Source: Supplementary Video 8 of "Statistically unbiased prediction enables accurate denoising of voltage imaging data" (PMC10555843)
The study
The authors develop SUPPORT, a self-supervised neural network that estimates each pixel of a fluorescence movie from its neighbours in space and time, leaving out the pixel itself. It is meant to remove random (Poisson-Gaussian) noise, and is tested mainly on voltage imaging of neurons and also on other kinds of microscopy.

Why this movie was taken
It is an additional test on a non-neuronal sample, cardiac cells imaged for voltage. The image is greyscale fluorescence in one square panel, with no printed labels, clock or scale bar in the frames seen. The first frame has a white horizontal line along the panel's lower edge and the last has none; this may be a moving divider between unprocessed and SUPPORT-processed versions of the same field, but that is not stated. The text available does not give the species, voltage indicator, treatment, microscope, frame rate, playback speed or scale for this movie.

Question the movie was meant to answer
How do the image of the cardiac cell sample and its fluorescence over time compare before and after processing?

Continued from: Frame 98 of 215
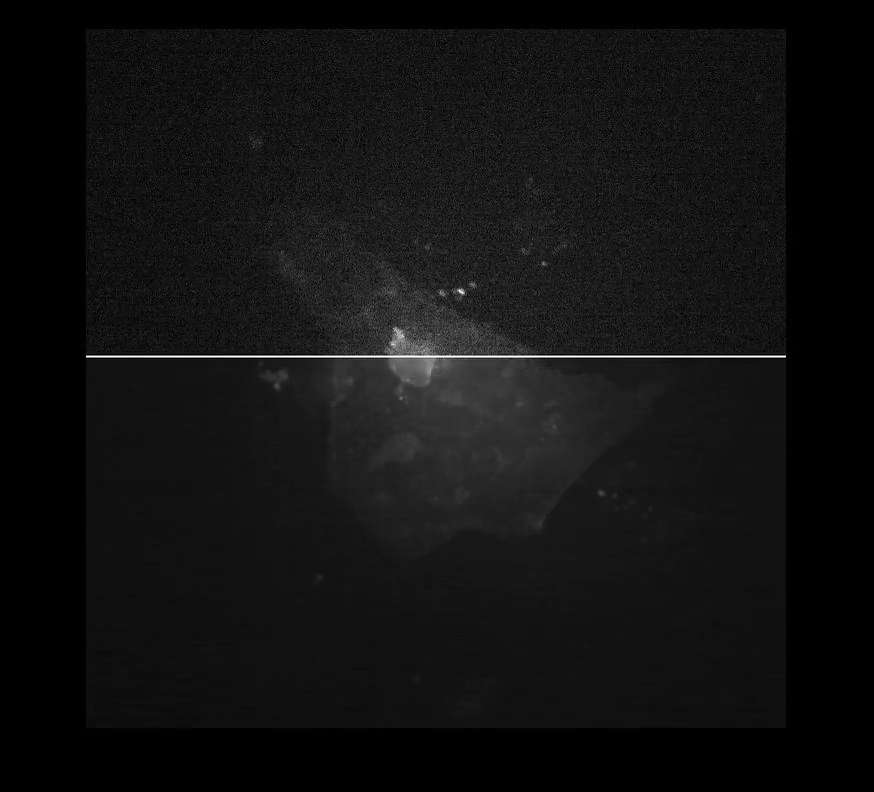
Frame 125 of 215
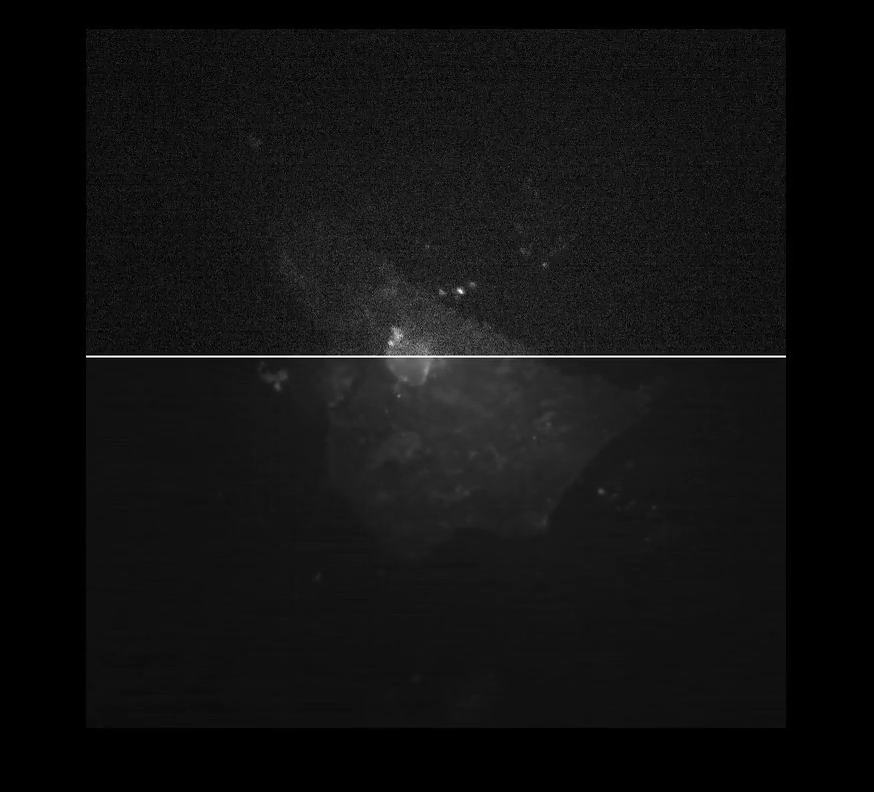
The cell reaches its lowest voltage near frames 99 to 103 and then rests, with no second upstroke. From that minimum the membrane sheet climbs slowly again, by about 4 to 5% by frame 125, in both the raw and the processed parts, as it did in the previous rest. A slow rise that restarts after each beat looks like diastolic depolarisation; in hiPSC cardiomyocytes, for example, rapid delayed-rectifier current largely sets the most negative voltage (PMC11380975), and its decay lets inward currents move the membrane toward threshold.

Mechanical recovery follows the electrical one. Folds near the far corner, held more than 1% of the cell's length out of place at frame 98, return by about frame 106, and the nucleus, the punctum below it and the lower corner recover by about the same time. Several specks outside were already back, so this is not stage drift. It fits relaxation lagging repolarisation while calcium is pumped into the SR and out of the cell.

Folds and puncta regain a little contrast as the slow rise proceeds, still far below their plateau level, so their contrast broadly follows the membrane signal.

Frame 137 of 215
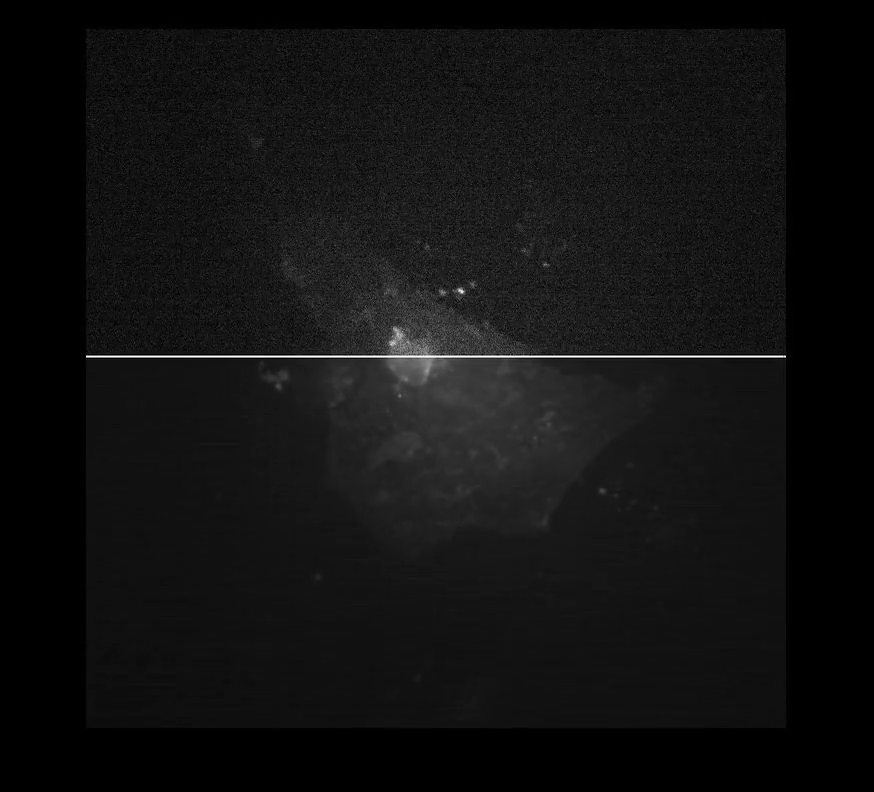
The cell probably remains between beats, its membrane still brightening slowly. The sheet gains another 3 to 4% over these frames, in the raw narrow end and the processed broad side alike, and the nuclear region rises with them. Since the minimum after the last beat, the total climb is about 8% of an action potential's brightness swing in most parts of the cell. Scaling with the beat signal everywhere is what a small change in surface voltage should do.

A slow rise before the next beat could be diastolic depolarisation: in spontaneously beating cardiac cells, HCN pacemaker current and calcium entry, opposed by little inward-rectifier current, move voltage toward threshold. A slow component in the indicator's own response after each beat is the main alternative.

The cell shows no new contraction. Its punctum below the nucleus, its broad corner and the specks beyond share only the same small jitter. With everything holding still, the rise cannot be blamed on movement, and the return seen after the last beat stands out as real relaxation.

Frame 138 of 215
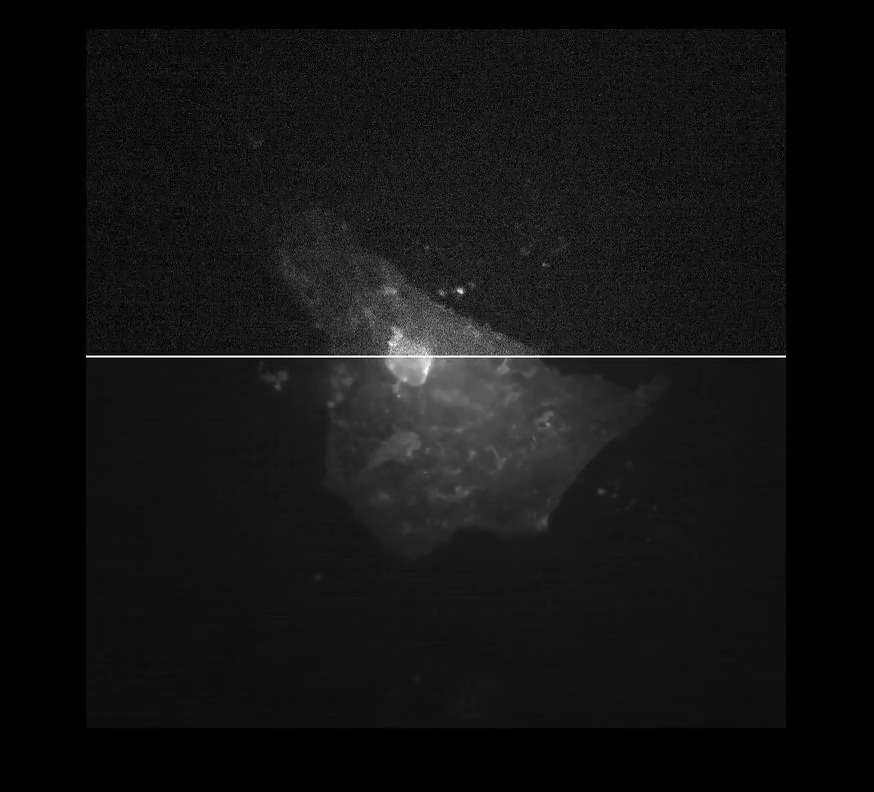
The cell fires a second action potential, which points to a rhythm. Its membrane sheet brightens by about 35 to 60% in one step in both the raw narrow end and the processed broad side, while the outside specks gain no brightness, as expected when inward current charges one electrically continuous cell. The upstrokes fall 76 frames apart (62 and 138) and the two steep falls about 77 apart (near 21 and 98), so frame 21 was the end of an earlier beat. The cell spends roughly 36 frames depolarised and 40 at rest. Such regularity fits automaticity, drive from coupled neighbours, or external pacing.

A second one-step rise, against falls with a long lead-in, strengthens the case for an indicator that brightens on depolarisation. Each upstroke has followed a slow climb that began after the previous repolarisation, as a pacemaker ramp would; that leans toward automaticity, in this cell or in cells coupled to it, without proving it.

Folds and the nuclear border regain contrast with the sheet, so voltage-responsive membrane contributes there, though processing or compression may sharpen them. The corners stay put, so no contraction is visible yet.

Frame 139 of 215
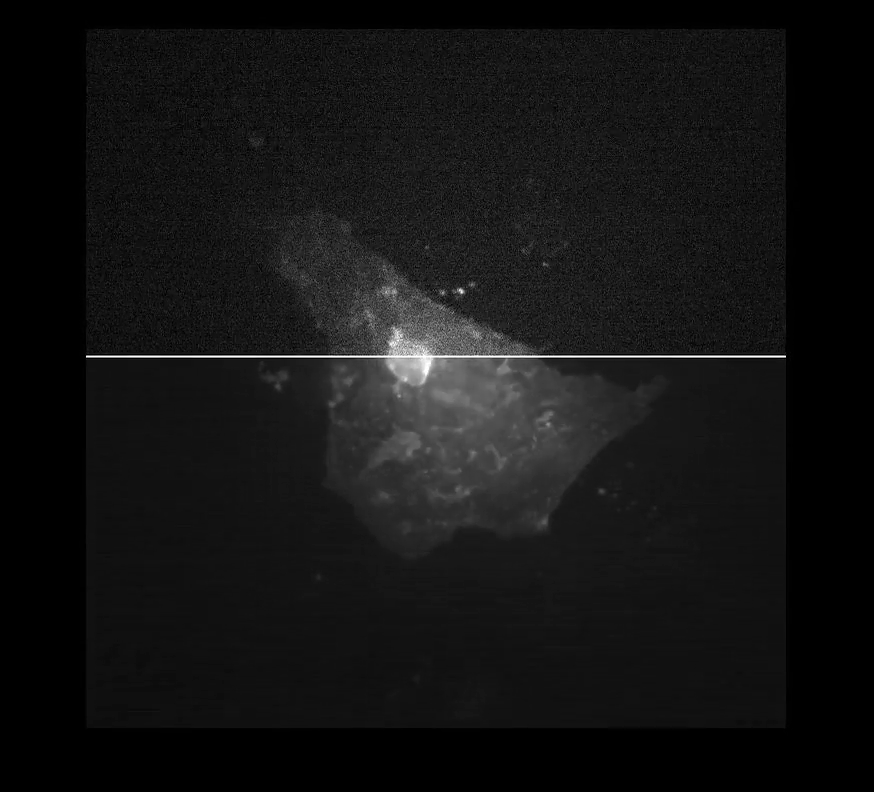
The cell is still depolarising, so the second upstroke spans at least two frames. Its membrane sheet brightens by a further 11 to 12%, equally in the raw narrow end and the processed broad side, while the outside specks gain nothing. Frame 138 may simply have caught the upstroke partway; frame averaging or compression could also spread it. Temporal smoothing by the denoiser cannot be the whole cause, because the raw half rises as much.

The interior of the nuclear region brightens until its border stands out less. It gains about the same share as the sheet, so most of its light probably comes from voltage-sensitive surface membrane above and below the nucleus, with steadier internal indicator adding little.

The nucleus, folds and corners hold position, so no contraction is visible. In cardiomyocytes generally, shortening lags the upstroke while calcium entry triggers SR release and myofilament activation.

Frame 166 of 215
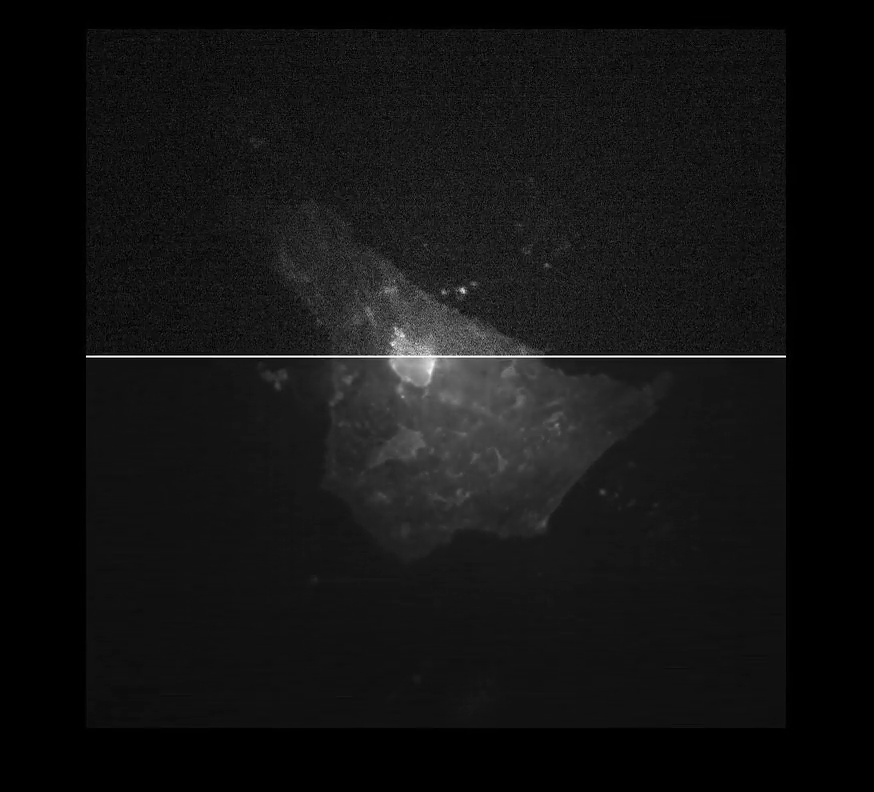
The cell reaches full brightness by about frames 140 to 144, then its second plateau sags. By frame 166 the membrane sheet has fallen to about 60 to 70% of its peak rise, in the raw and processed parts alike, without the steep fall seen at frame 98. In cardiomyocytes generally, this is when inactivating L-type calcium current slowly yields to outward potassium current. The nuclear border stands out again as the brightness over the nucleus ebbs.

The cell contracts during this plateau, repeating the previous beat. Its side margin, far corner and specks beside the margin move inward within a few frames of the upstroke. The far corner then swings outward past its resting place by about 1% of the cell's length, and folds inside it are drawn toward it by nearly 2%, by more than the nucleus or nearby specks move. The lower corner shifts first inward and then back, so the corners are not fixed anchors. A second, nearly identical sequence rules out chance drift.

Slow shortening a few frames behind the voltage fits calcium-triggered myofilaments. The outward swing, with specks on other sides also displaced, suggests that unlabelled beating neighbours or a compliant layer pull on the cell too.

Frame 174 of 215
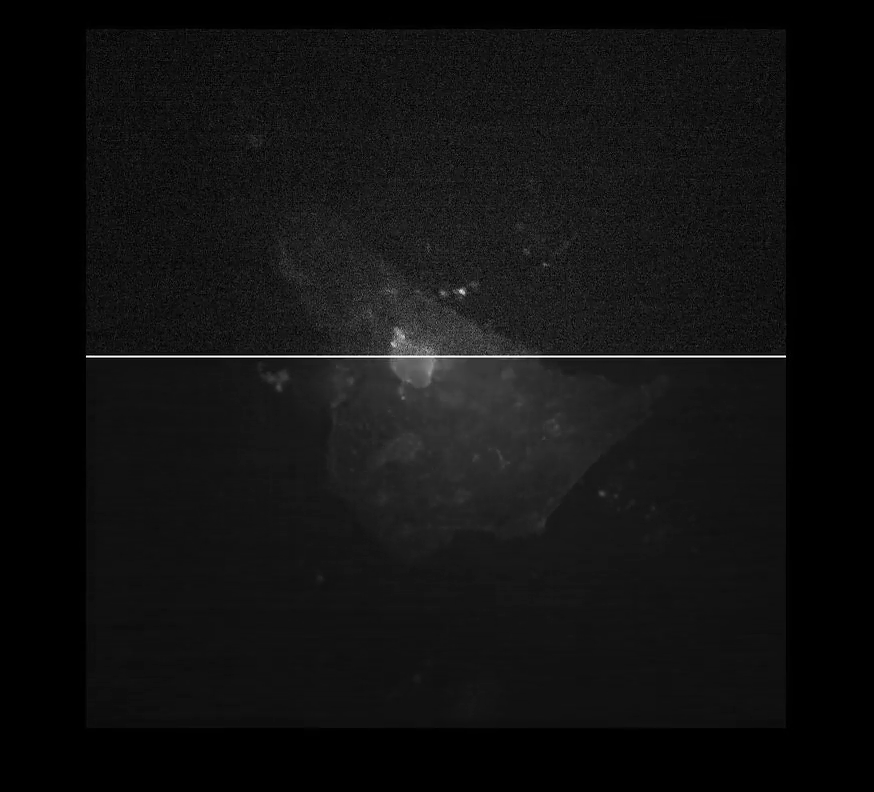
The cell is repolarising from its second action potential. Membrane fluorescence sags slowly until about frame 172, then falls steeply to about a tenth of its peak rise by frame 174, in both the raw narrow end and the processed broad side, while the outside specks stay bright. The slow-then-fast shape repeats the previous beat and fits L-type calcium current giving way to rapidly growing potassium currents.

The timing repeats too. Steep falls near frames 21, 98 and 174 are 76 to 77 frames apart, and both complete action potentials last about 36 frames. That makes the rhythm very probable and largely rules out bleaching or random drift, though it does not separate pacing from automaticity.

The folds and nuclear border lose contrast again as the voltage falls, while the specks outside stay as sharp as before. That argues against focus drift and favours voltage-responsive membrane in the folds, perhaps with some smoothing by the denoiser and compression.

The far corner has already swung most of the way back by frame 174, but the folds inside it and the nucleus are still held toward it, so mechanical relaxation has begun unevenly and lags the voltage.

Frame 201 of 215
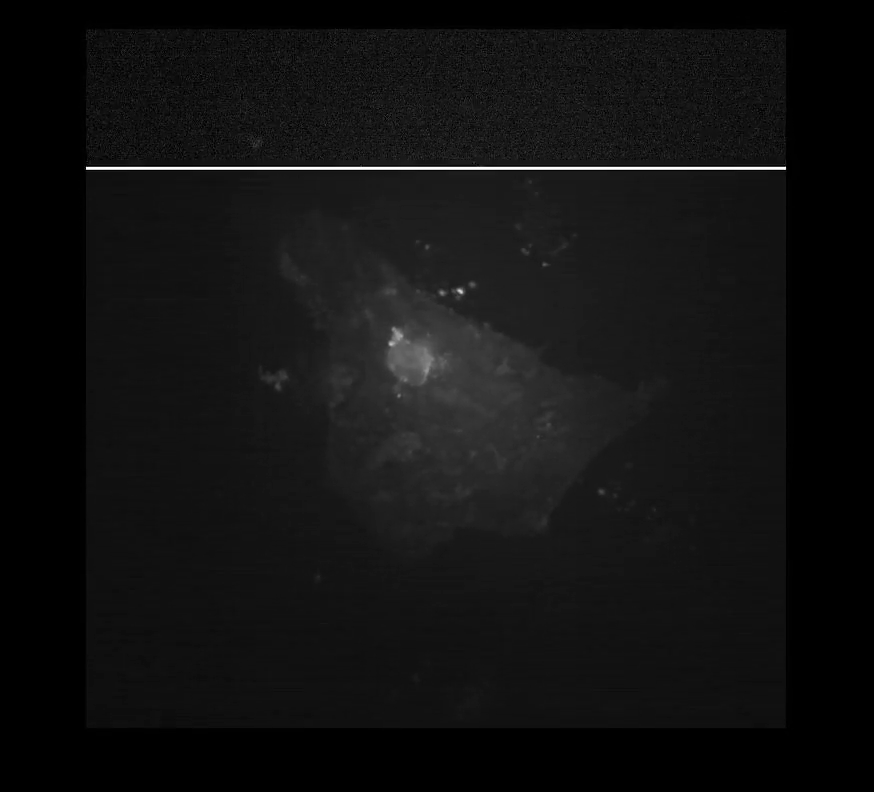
The cell rests between beats while its interior finishes relaxing. After the repolarisation around frame 174, the membrane reaches its lowest level near frame 176 and then brightens slowly, by about 4 to 5% in the sheet by frame 201, with no new upstroke. This is the third rest to show the same slow climb. The rhythm also fits, since a 76-frame cycle puts the next beat near frame 214.

The folds near the far corner return by nearly 2% of the cell's length, and the nucleus by less, all by about frame 184; several specks outside were already back by frame 174. The same return followed the previous beat at the same delay. In cardiomyocytes generally, relaxation lags repolarisation while SERCA and sodium-calcium exchange clear calcium, which fits this delay.

The processed view now covers the whole cell, resolving an uneven, bright-edged nuclear region with puncta beside it, perhaps ER, Golgi or vesicles holding indicator, and a margin with tiny protrusions that grain had hidden. Some of the finest texture could still come from processing.

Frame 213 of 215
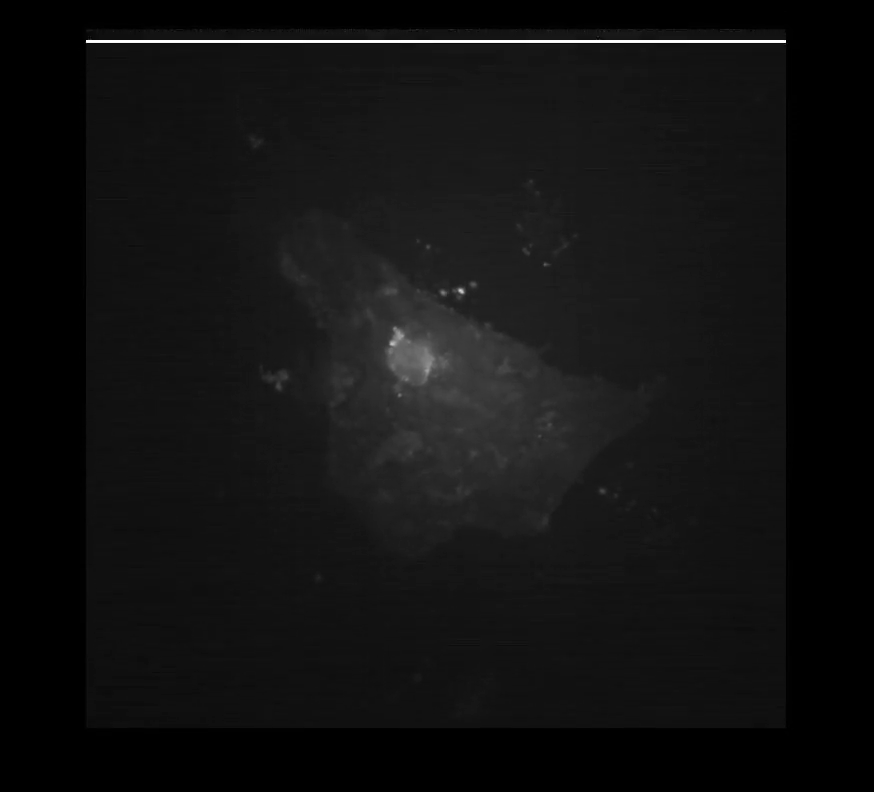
The cell is still at rest, with no third upstroke by this frame, but its membrane continues to brighten slowly. The sheet gains about 4% over these frames from the narrow end to the broad side, and the nuclear region gains the same share, while specks outside change by about 1%. The upstrokes at frames 62 and 138 predict the next around 214, one frame ahead.

The whole cell now lies in the processed view, where low noise makes the climb easy to follow, and its size matches the climbs recorded with grain still present in the previous two rests. In cardiomyocytes generally, strong inward-rectifier potassium current keeps diastole flat until a stimulus arrives, whereas automatic cells drift toward threshold, as hiPSC cardiomyocytes with little of that current do (PMC6990378). The climb therefore leans toward automaticity in this cell or its coupled neighbours; a slow tail in the indicator's response could imitate it.

Mechanical relaxation has finished. The folds, nucleus, corners and outside specks share only a small common jitter.

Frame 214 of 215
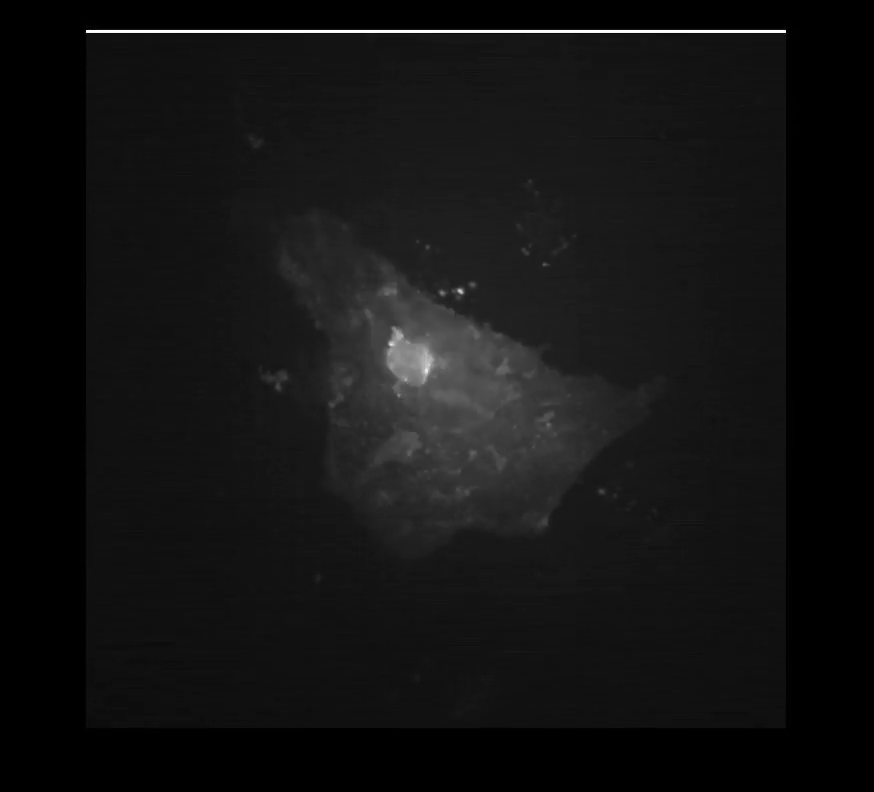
The cell fires its third action potential, one frame after the last resting view and exactly where the rhythm predicted. Its membrane sheet brightens together by about 25 to 40% from the narrow end to the broad corners, while the outside specks gain no brightness, as expected when inward current charges one continuous membrane. Upstrokes at frames 62, 138 and 214 are 76 frames apart. This frame has covered just under half of the previous beat's rise, less than the first frame of either earlier upstroke, so it was probably caught earlier in its course, as a cycle slightly longer than 76 frames would do. Equal intervals fit steady automaticity or pacing; the slow climb before each beat favours automaticity, in this cell or a coupled one.

The whole cell is now processed, so denoising has kept the onset abrupt, without an obvious early leak into frame 213.

Folds, patches and the nuclear border sharpen in the same step, before any contraction is visible: corners hold, and nucleus and specks shift together only slightly. Voltage-responsive membrane standing out, helped by processing or compression, explains this contrast without any change in cell height.

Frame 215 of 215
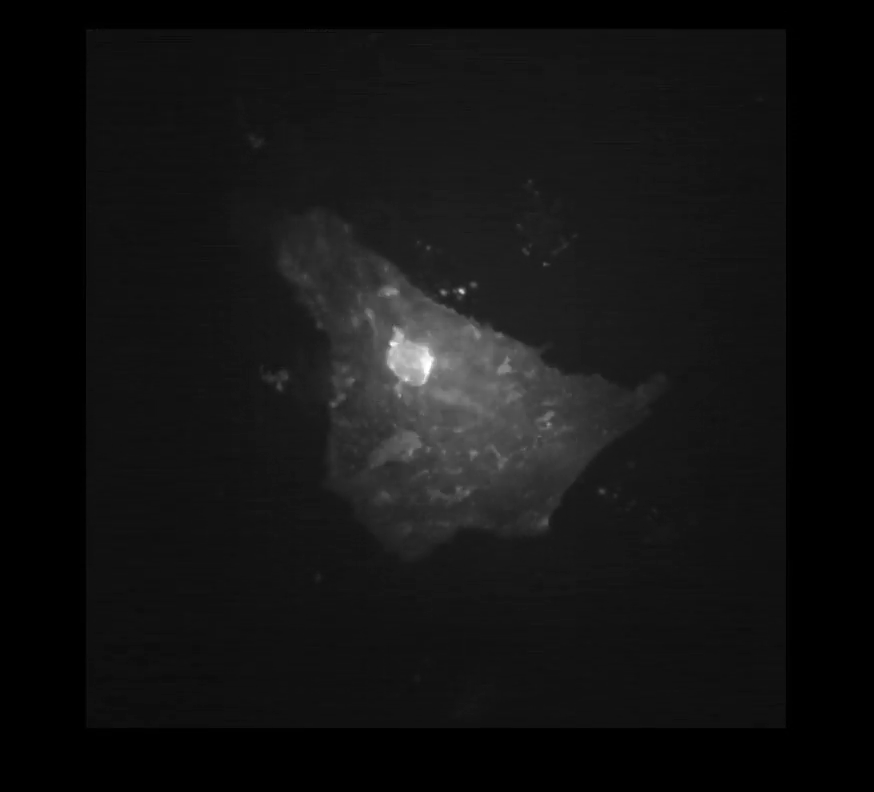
The cell is still depolarising as the movie ends, so its third upstroke, like the second, spans at least two frames. The membrane sheet brightens by a further 30% or so from the narrow end to the broad corners, reaching about 90% or more of the previous beat's peak rise, while the outside specks barely change, as expected if inward current is still charging the membrane toward plateau. Denoising could spread the onset in time, but the raw half also rose over two frames at frame 139, so the recording itself, or compression, probably contributes.

The nuclear region brightens across its interior as well as its border, in step with the sheet, fitting surface membrane above and below the nucleus as its main source of light. Folds and puncta sharpen more in this step than in the last, but compression or processing may add to that.

The nucleus and specks shift slightly together while the corners barely move, so no contraction is visible; in the earlier beats it began a few frames after the upstroke. The movie ends before this beat's repolarisation, and regular timing alone cannot separate pacing from steady automaticity.

